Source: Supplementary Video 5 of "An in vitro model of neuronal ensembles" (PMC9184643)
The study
The authors dissociate hippocampal cells from late-stage (E17-18) mouse embryos and let them self-organise on a PDMS mold into a "MoNNet", a culture of many spheroids of cells linked by interconnections. They image calcium across whole cultures to study network activity, test drugs on it, and model schizophrenia-related mutations.

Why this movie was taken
It belongs to a set of drug tests on MoNNets. Bicuculline (10 µM) blocks GABA-A receptors, which mediate inhibitory transmission. Neurons express the calcium sensor GCaMP6f from the synapsin promoter, delivered by AAV; shown in grey, brighter when calcium rises, a proxy for neuronal activity. Left panel ("Before"): baseline. Right panel ("After"): same sample after treatment (1 h in the paper's drug tests). The two recordings are played side by side. Wide-field fluorescence, recorded at 30 frames per second; only a subset is shown, with a printed clock from 0 to about 140 s. Scale bar 500 µm. Culture age is not stated for this movie.

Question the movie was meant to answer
Does blocking GABA-A receptors change calcium activity within spheroids and its timing across them, and if so, how?

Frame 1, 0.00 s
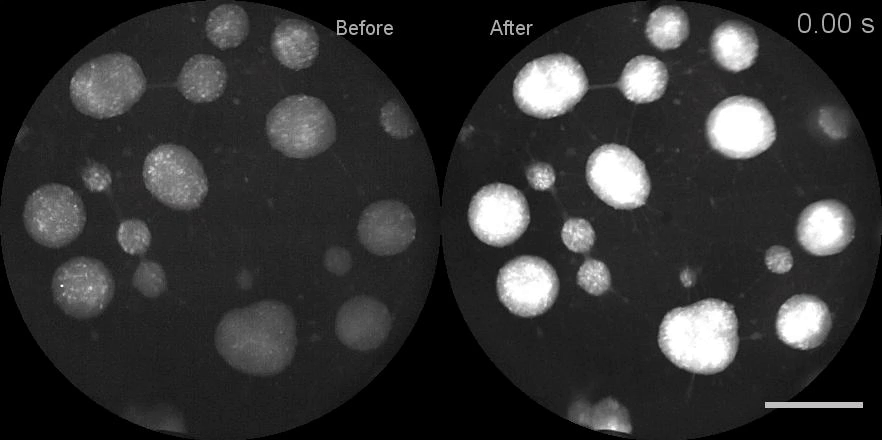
Each spheroid is a ball of hippocampal neurons, and bundles of neurites join some of them into one network: a thick tract links the large upper spheroid to its smaller neighbour, and finer strands run along a chain of three small spheroids. Glutamatergic neurons excite one another within spheroids and probably across these tracts. In mature hippocampal circuits, GABA-releasing interneurons open chloride channels (GABA-A receptors) that limit how many cells fire together; in young neurons GABA can instead depolarise, so culture age matters. Bicuculline removes this brake, testing whether inhibition keeps activity sparse and spheroids independent. GCaMP6f reports calcium, which enters mainly during spiking.

At baseline, the network is in a low-activity state, with scattered bright cells standing out in several left-hand spheroids while those toward the lower right stay dim and even. After bicuculline, calcium is high in nearly every spheroid at once, including those that were dim before, as expected if recurrent excitation now recruits most neurons. The large spheroids are saturated, so single cells are lost there, though they remain visible in the small ones. One frame cannot separate a shared burst caught near its peak from a lasting rise in calcium; a fall in the coming seconds would favour the burst.

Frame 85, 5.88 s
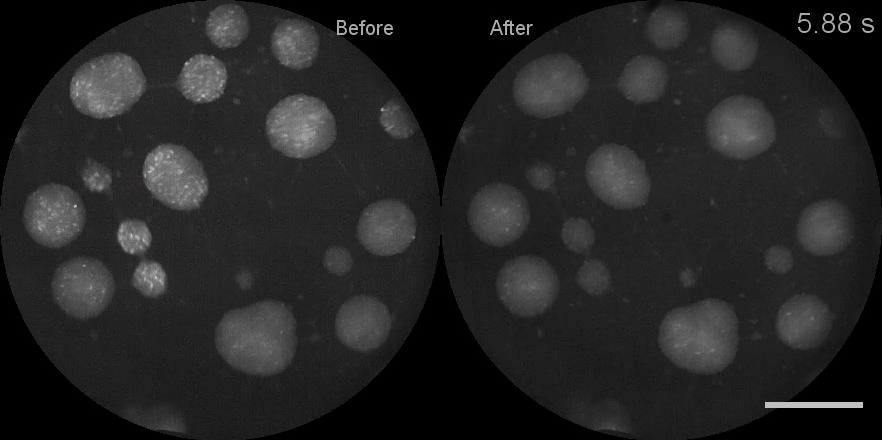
The bicuculline-treated network has come out of a shared burst: calcium falls in every spheroid together, most steeply over the first two seconds, and is nearly flat by about four. This settles the earlier question in favour of a burst over a lasting rise. Once firing stops, pumps and exchangers clear calcium; the tail of seconds probably reflects a heavy calcium load, since GCaMP6f itself reports faster. With GABA-A receptors blocked, the burst was probably ended by vesicle depletion and calcium-activated potassium currents, which would also keep neurons refractory. The treated spheroids now look even and quiet, with few bright cells and the small chain dimmer than at baseline.

Before the drug, spheroids change out of step: the lowest spheroid of the small chain and the smaller partner on the thick tract brighten, while the lower-left large spheroid dims. So local groups of neurons are active at different times, consistent with inhibition limiting spread between them.

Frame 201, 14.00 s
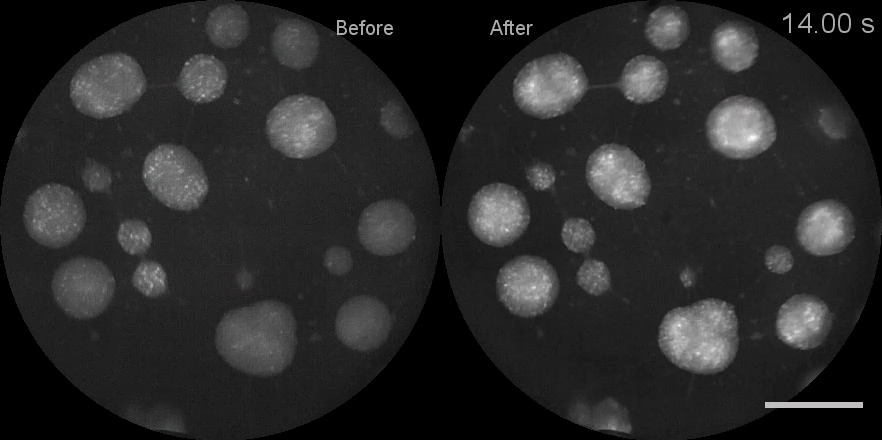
The treated network fires in repeated waves rather than one isolated burst. Calcium is already falling again in all spheroids by 8.1 s, so a second burst began after the last note, and a third follows at 12.6-13.4 s, giving a cycle of roughly 6 s. That pause fits the time vesicle pools and potassium currents probably need to recover.

The third burst spreads: the upper-right and right-hand spheroids light first, while the left-hand ones stay dim, then nearly all are bright within a second. The smaller partner on the thick tract leads its large neighbour, and the tract brightens, consistent with spikes crossing in its axons. Conduction over about 2 mm should take only milliseconds to tens of milliseconds, so much of the lag is probably local recruitment. "At once" in my first note therefore holds only to within about a second.

At baseline, calcium sinks slowly in several spheroids, notably the upper-right pair, without a shared burst.

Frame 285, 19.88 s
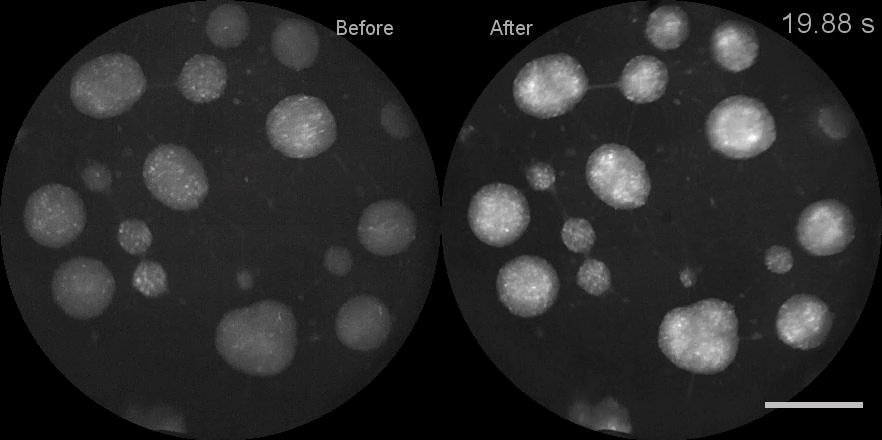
The bicuculline-treated network completes another cycle, with calcium reaching its low between 16 and 18 s and a fourth burst filling every spheroid by 19.0 s. The roughly 6 s spacing repeats, so the bursts look paced by a network-wide recovery process, probably vesicle refilling and decay of potassium currents, until a few spontaneous spikes can reignite recurrent excitation. The spheroid at the right-hand field edge and the upper-right one again rise first, and the left-hand ones follow within about half a second, so the leading region of the third burst recurs.

As calcium falls, cells and patches stand out at 14.0 s and again, in a very similar pattern, at 19.9 s. The same neurons probably take up more calcium, clear it more slowly or carry more sensor each time. Fine neurites around the central spheroid and the smaller tract partner show up near the peak, as expected if axonal calcium rises with spiking.

At baseline, the large upper-left and central spheroids and the smaller tract partner keep dimming slowly, while the right-hand and lower-right ones stay at a flat, low level. No shared burst occurs.

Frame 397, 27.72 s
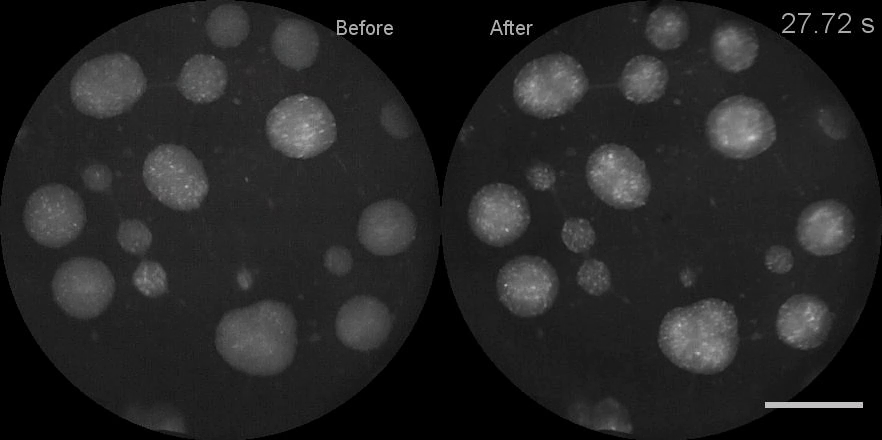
The bicuculline-treated network stays quiet from about 22 to 24 s, then fires a fifth burst that recruits every spheroid between 24.1 and 24.6 s, keeping the cycle near 6 s. The right-hand and upper-right spheroids are already bright while the central and left-hand ones are still climbing. As in the third burst, this suggests a favoured starting region, perhaps the most excitable or best-connected.

This burst holds for about 2.5 s, nearly twice as long as the earlier ones, then calcium collapses in large and small spheroids together near 26.8 s. A shared end suggests that spheroids keep one another firing until the whole network fails, rather than each stopping by itself. What prolonged this burst is not visible.

Calcium rises evenly through the smaller and central spheroids but falls in a speckled pattern. Fine neurites probably load and clear quickly, while bulkier cell bodies hold calcium longer, which may add to the recurring bright pattern noted earlier.

At baseline, the middle chain spheroid dims while a tiny spheroid above the large bottom one brightens slightly, still without a shared burst.

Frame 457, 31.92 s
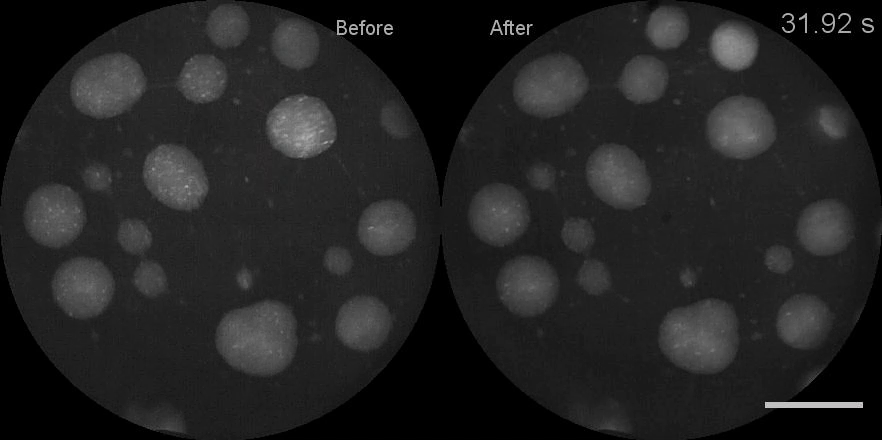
The bicuculline-treated network is caught igniting its sixth burst, so the onset is well resolved. Calcium falls everywhere from 27.7 s and is low by about 30.5 s. By 31.9 s the upper-right spheroid and one near the field edge are strongly lit, the top spheroid, the large one below and the smaller tract partner are starting to rise, and the left-hand and bottom spheroids remain low. The right-hand spheroid is also still low, so the favoured starting region narrows to the upper right, though a source beyond the field could drive it. Its neurons probably recover first or receive the most excitation. This onset comes over 7 s after the fifth, but the fifth burst lasted longer, and the quiet gap since it ended is about 5 s, close to the 4.6-5.2 s of earlier cycles. Recovery therefore seems to be counted from the end of a burst.

At baseline, the lowest chain spheroid loses calcium by about 30.5 s and the tiny spheroid has a brief event near 28.8 s. The large upper-right spheroid only fluctuates by a few percent, and the right-hand and lower-left ones stay flat, so this is a quiet period with only local events.

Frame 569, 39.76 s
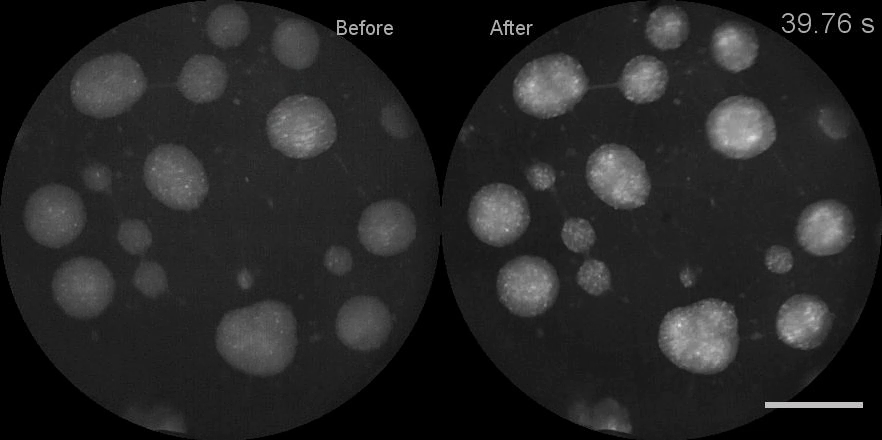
The bicuculline-treated network finishes its sixth burst and fires a seventh, again spreading from right to left. Calcium is already falling everywhere by 33.9 s and is low by about 37 s. By 38.4 s the top, upper-right and right-hand spheroids and the smaller tract partner are bright, as is the lower-right one, and the large bottom one is rising, but the central, left-hand and chain spheroids stay low until after that, then light by 39.2 s. The central spheroid lags though it lies near lit ones, so connectivity probably matters as well as distance. The thick tract glows while the large upper-left spheroid is still dim, consistent with axons from the smaller partner carrying spikes ahead of its recruitment.

Early and late recruits then lose calcium together from about 39.2 s. A staggered start with a shared end suggests that firing is kept up by exchange between spheroids and fails across the whole network at once, rather than running out locally.

At baseline, calcium sinks gradually in the large upper-right, central and several other spheroids; this partly shared decline tempers my "out of step", but no burst occurs. The tiny spheroid has another brief event of its own near 38.9 s.

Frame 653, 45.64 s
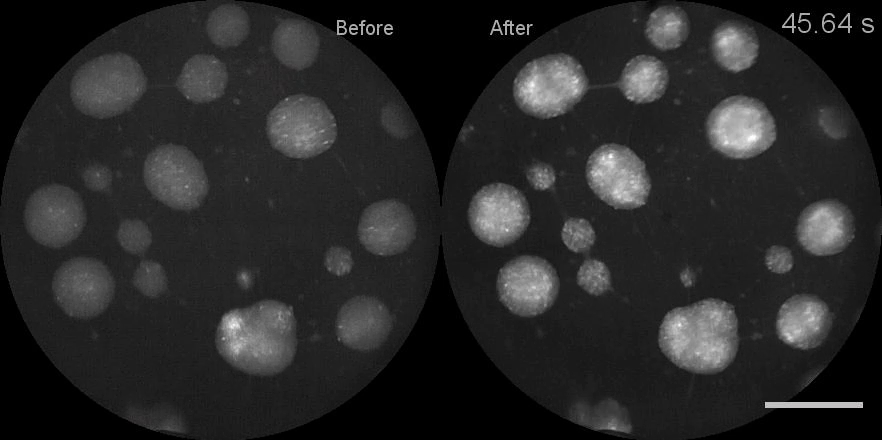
Before the drug, one spheroid now bursts largely on its own. The large bottom spheroid is quiet at 43.7 s, lights across most of its body by 44.8 s, then keeps high calcium mainly in its left side and upper right lobe at 45.6 s, so groups of neurons within it differ in firing or calcium clearance. The tiny spheroid above and the small one beside the right-hand spheroid brighten by 45.6 s, possibly recruited by it, yet the lower-right neighbour and the rest stay low. Intact GABA-A signalling therefore does not prevent strong local recruitment, but probably limits its spread, along with weak coupling.

With those receptors blocked, an eighth burst fills every spheroid between 43.7 and 44.8 s, about 6 s after the seventh, and is fading by 45.6 s. At 44.0 s the field-edge and upper-right spheroids alone have clearly risen, so that region leads again; the large bottom and lower-left spheroids are still low at 44.2 s. Near the peak, a fine neurite strand shows between the bottom and tiny spheroids, a plausible route for that baseline spread.

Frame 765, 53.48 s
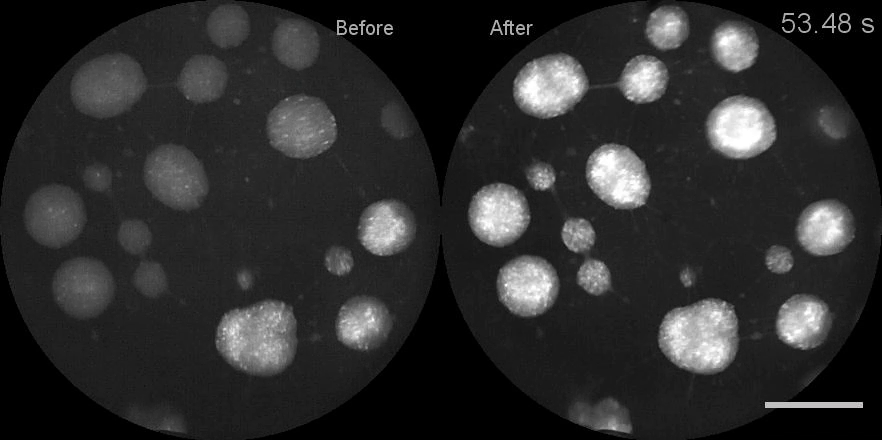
The bicuculline-treated network misfires, then recovers. About 6 s after the eighth burst, calcium jumps by 50.4 s in the top, upper-right and right-hand spheroids and the smaller tract partner, but the large upper-left, central, left-hand and bottom spheroids stay low, and the wave is dying by 51.2 s. The drive probably fell short of their threshold. By 52.1 s those silent spheroids are strongly lit, while the large upper-right one is still partly decayed and saturates only by 52.6 s. The usual leader now follows, probably because it was still refractory. Blocking GABA-A receptors therefore makes spread likely but not certain.

At baseline, the bottom spheroid fires again, more strongly, by 47.6 s. A sector of its lower-right neighbour lights too, then that whole spheroid and the right-hand one burst by 51.2 s. The bottom spheroid's burst thus belongs to a local cluster rather than standing "largely on its own". This slow, stepwise recruitment, with the left half quiet, fits inhibition restraining spread.

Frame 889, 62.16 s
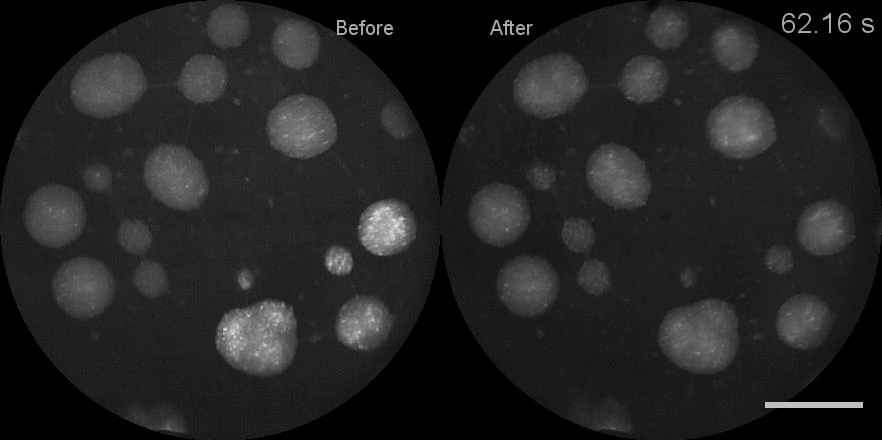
The bicuculline-treated network completes another whole-field burst, and its usual leaders are back in front. Calcium has cleared by 56.3 s and stays low until 57.7 s; by 58.5 s the top, upper-right and right-hand spheroids and the smaller tract partner are bright, while the large upper-left, central, left-hand and bottom spheroids are still quiet. All are bright by 59.4 s. The same leading group that failed to recruit the rest at 50.4 s now succeeds, which supports a temporary shortfall in drive or readiness rather than a broken connection. The leaders started about a second earlier, yet they stop with the followers near 60.2 s, as expected if late recruits feed excitation back to them. The tiny spheroid brightens before its large bottom neighbour, so it probably receives input by another route or needs less drive to fire.

At baseline, the right-hand spheroid keeps calcium high, the one beside it and the tiny one climb, while the bottom and especially the lower-right spheroid sink but stay well above their earlier level. Since the treated cells clear larger loads within about three seconds, this plateau probably reflects continued, staggered firing rather than slow clearance. Other baseline spheroids rise only slightly.

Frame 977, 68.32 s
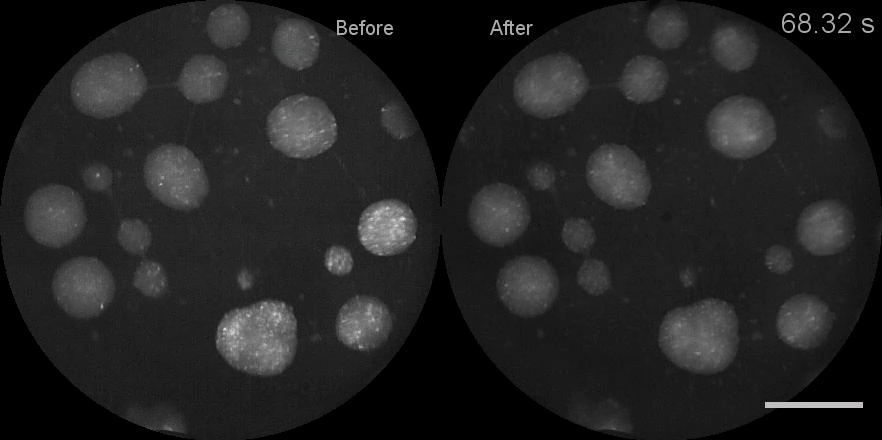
The bicuculline-treated network fires another full burst, but recruitment takes a different path. Calcium is low until 64.1 s, when only the tiny spheroid has brightened. By 65.2 s the upper, central, right-hand and chain spheroids and the upper of the two left-hand spheroids are lit, while the large bottom, lower-right and lower-left ones stay dim and follow about 0.3 s later. The burst also ends in two groups: by 66.4 s the upper, central and left-hand spheroids have lost much of their calcium, including the late-starting lower-left one, while the bottom, lower-right and right-hand ones fall about 0.3 s after them. Firing time therefore follows neighbourhood more than starting order, probably because each group is sustained by its closest partners. The right-to-left order I described is not fixed; routes probably shift with which spheroids have recovered. The bottom spheroid also lags its already active tiny neighbour, which probably supplies too little drive alone. Calcium is low again by 68.3 s.

At baseline, the lower-right cluster slowly loses calcium, most clearly in the right-hand and tiny spheroids, as expected if its staggered firing is waning. The lowest chain spheroid has a brief event of its own, peaking near 67.2 s while its chain partners stay dim. By 68.3 s scattered single cells brighten in the central and upper-right spheroids. With GABA-A receptors working, such activity still fails to ignite the network.

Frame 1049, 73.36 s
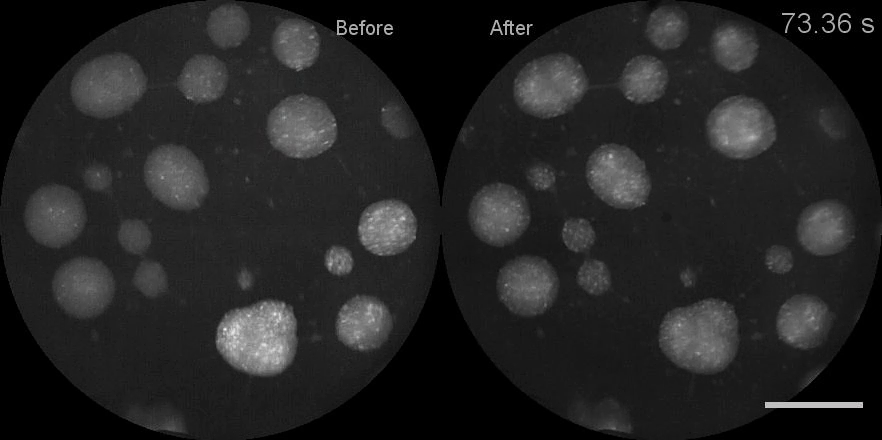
The bicuculline-treated network fires another burst about 6 s after the last, and the central spheroid now joins the leaders. Calcium stays low through 70.0 s; by 70.8 s the top, upper-right, right-hand and central spheroids and the smaller tract partner are strongly lit and the large upper-left one is rising. The chain and tiny spheroids have brightened only modestly, while both left-hand ones, the large bottom one and its lower-right neighbour remain dim. All have fired by 71.7 s. The central spheroid led the left-hand ones last time too, but lagged in earlier bursts, so its recovery state or incoming drive probably varies. The bottom, lower-right and lower-left spheroids were late in both bursts, perhaps because they receive weaker input.

At baseline, the lower-right cluster keeps losing calcium until about 72.5 s, then the large bottom spheroid fires again by 73.4 s and the right-hand one rises more modestly. The cluster was therefore pausing rather than simply waning. Spheroids to the left stay quiet, so this renewed activity is still local.

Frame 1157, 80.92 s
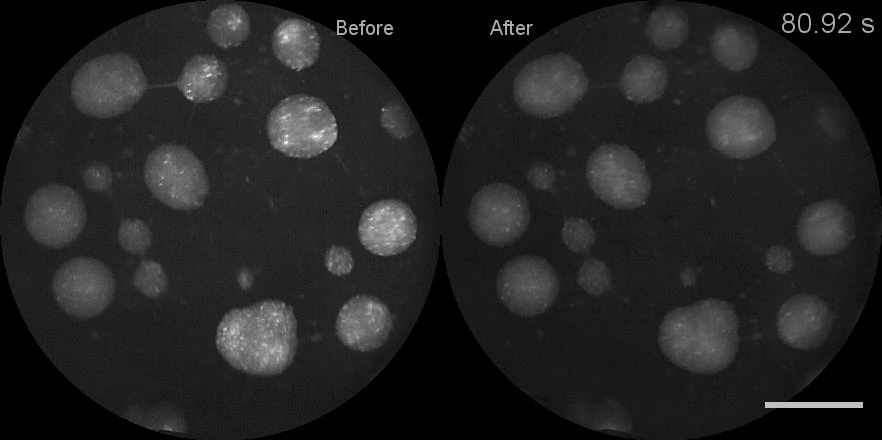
Before the drug, a second part of the network becomes active while the lower-right cluster continues to fire. The smaller upper-right spheroid rises first, from about 73.5 s, then scattered neurons brighten in the smaller tract partner from about 76 s, followed by the top spheroid by 78.4 s and a few intensely bright cells in the large upper-right one by 80.9 s. This looks like sparse, cell-by-cell recruitment, as expected where inhibition holds most neighbours below threshold. The thick tract brightens too, probably from spikes in the smaller partner's axons, yet the large upper-left spheroid stays quiet; with GABA-A receptors blocked, the same pair fires within a fraction of a second. The lower-right spheroid lights as a whole at 78.4 s, with the bottom one also rising, and falls within about a second, so brief dense bursts remain possible but stay local.

The bicuculline-treated network bursts again about 6 s after the last time, filling every spheroid by 77.3 s and returning to low calcium by 80.9 s. The tiny spheroid brightens slightly at 75.9 s, before any other; the upper and right-hand spheroids follow near 76.6 s, and the central, left-hand and bottom ones about 0.2-0.3 s later.

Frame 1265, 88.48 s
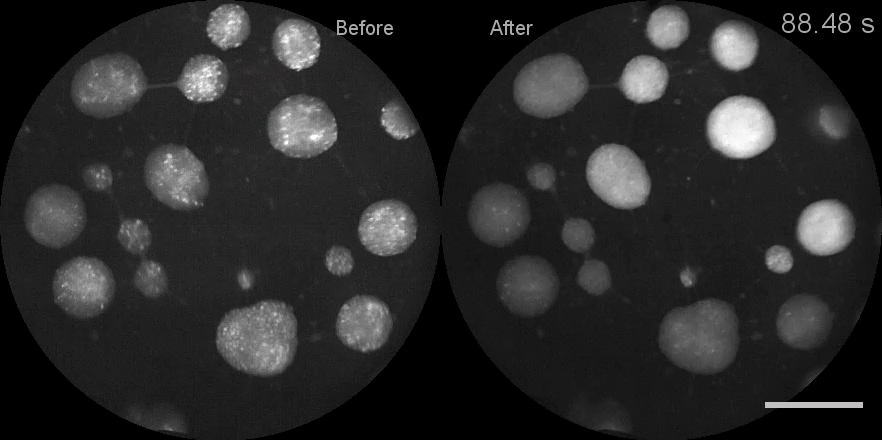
Before the drug, the upper part of the network steps up to strong firing. The top spheroid, until now sparsely active, lights across its body at 82.6-83.4 s as the smaller tract partner and the smaller upper-right spheroid jump too, and the one at the field edge follows at 85 s. Activity also reaches the left half, still in pieces: the lower-left spheroid brightens briefly at 81.8 s, then fires as a whole at 87.1 s and is falling at 88.5 s, while the left-hand spheroid just above it stays dim. Scattered neurons brighten in the central, chain and large upper-left spheroids from about 83 s, so the upper-left partner of the thick tract is no longer silent. Neighbours thus join one after another over seconds and then stay active. With inhibition intact, shared drive probably recruits only the most excitable cells in most spheroids.

The bicuculline-treated network fills every spheroid by 83.4 s, clears by 86 s and is igniting again at 88.5 s. The central spheroid is among the leaders again, while the left-hand, bottom and lower-right ones remain low, so this ordering recurs. The tiny spheroid brightens by 81.8 s, ahead of the rest as at 64.1 and 75.9 s, probably because it has a low threshold; whether it triggers bursts is unproven.

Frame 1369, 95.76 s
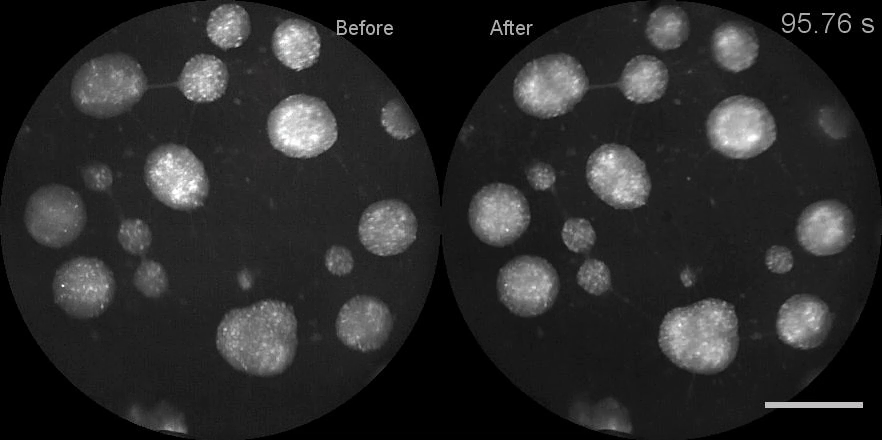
Before the drug, strong firing spreads to the central and large upper-right spheroids while the upper group stays active. The central spheroid lights throughout at 91.0 s, dips by 92.1 s, then brightens again and holds calcium in many cells to 95.8 s; the large upper-right one climbs gradually and stays high. The lower-left spheroid bursts as a whole again and again, at 89.6, 91.3 and 94.4 s, falling between. Its neurons can therefore synchronise and recover within 2-3 s without any drug, probably through the same recurrent excitation and depression that act on a larger scale when GABA-A receptors are blocked. Inputs between spheroids may pass activity along, but the left-hand spheroid barely responds and the lower-right one dims. Intact inhibition thus still permits dense local firing without a shared burst.

In the bicuculline-treated network, the burst igniting earlier fills every spheroid by 89.6 s and clears by about 92 s. The tiny spheroid brightens at 93.2 s while the others are still low, and all the large ones are saturated by 94.6 s. It has now risen ahead of every burst since about 58 s, so early firing there is recurrent. It could help trigger bursts, or simply respond first to an unseen common input.

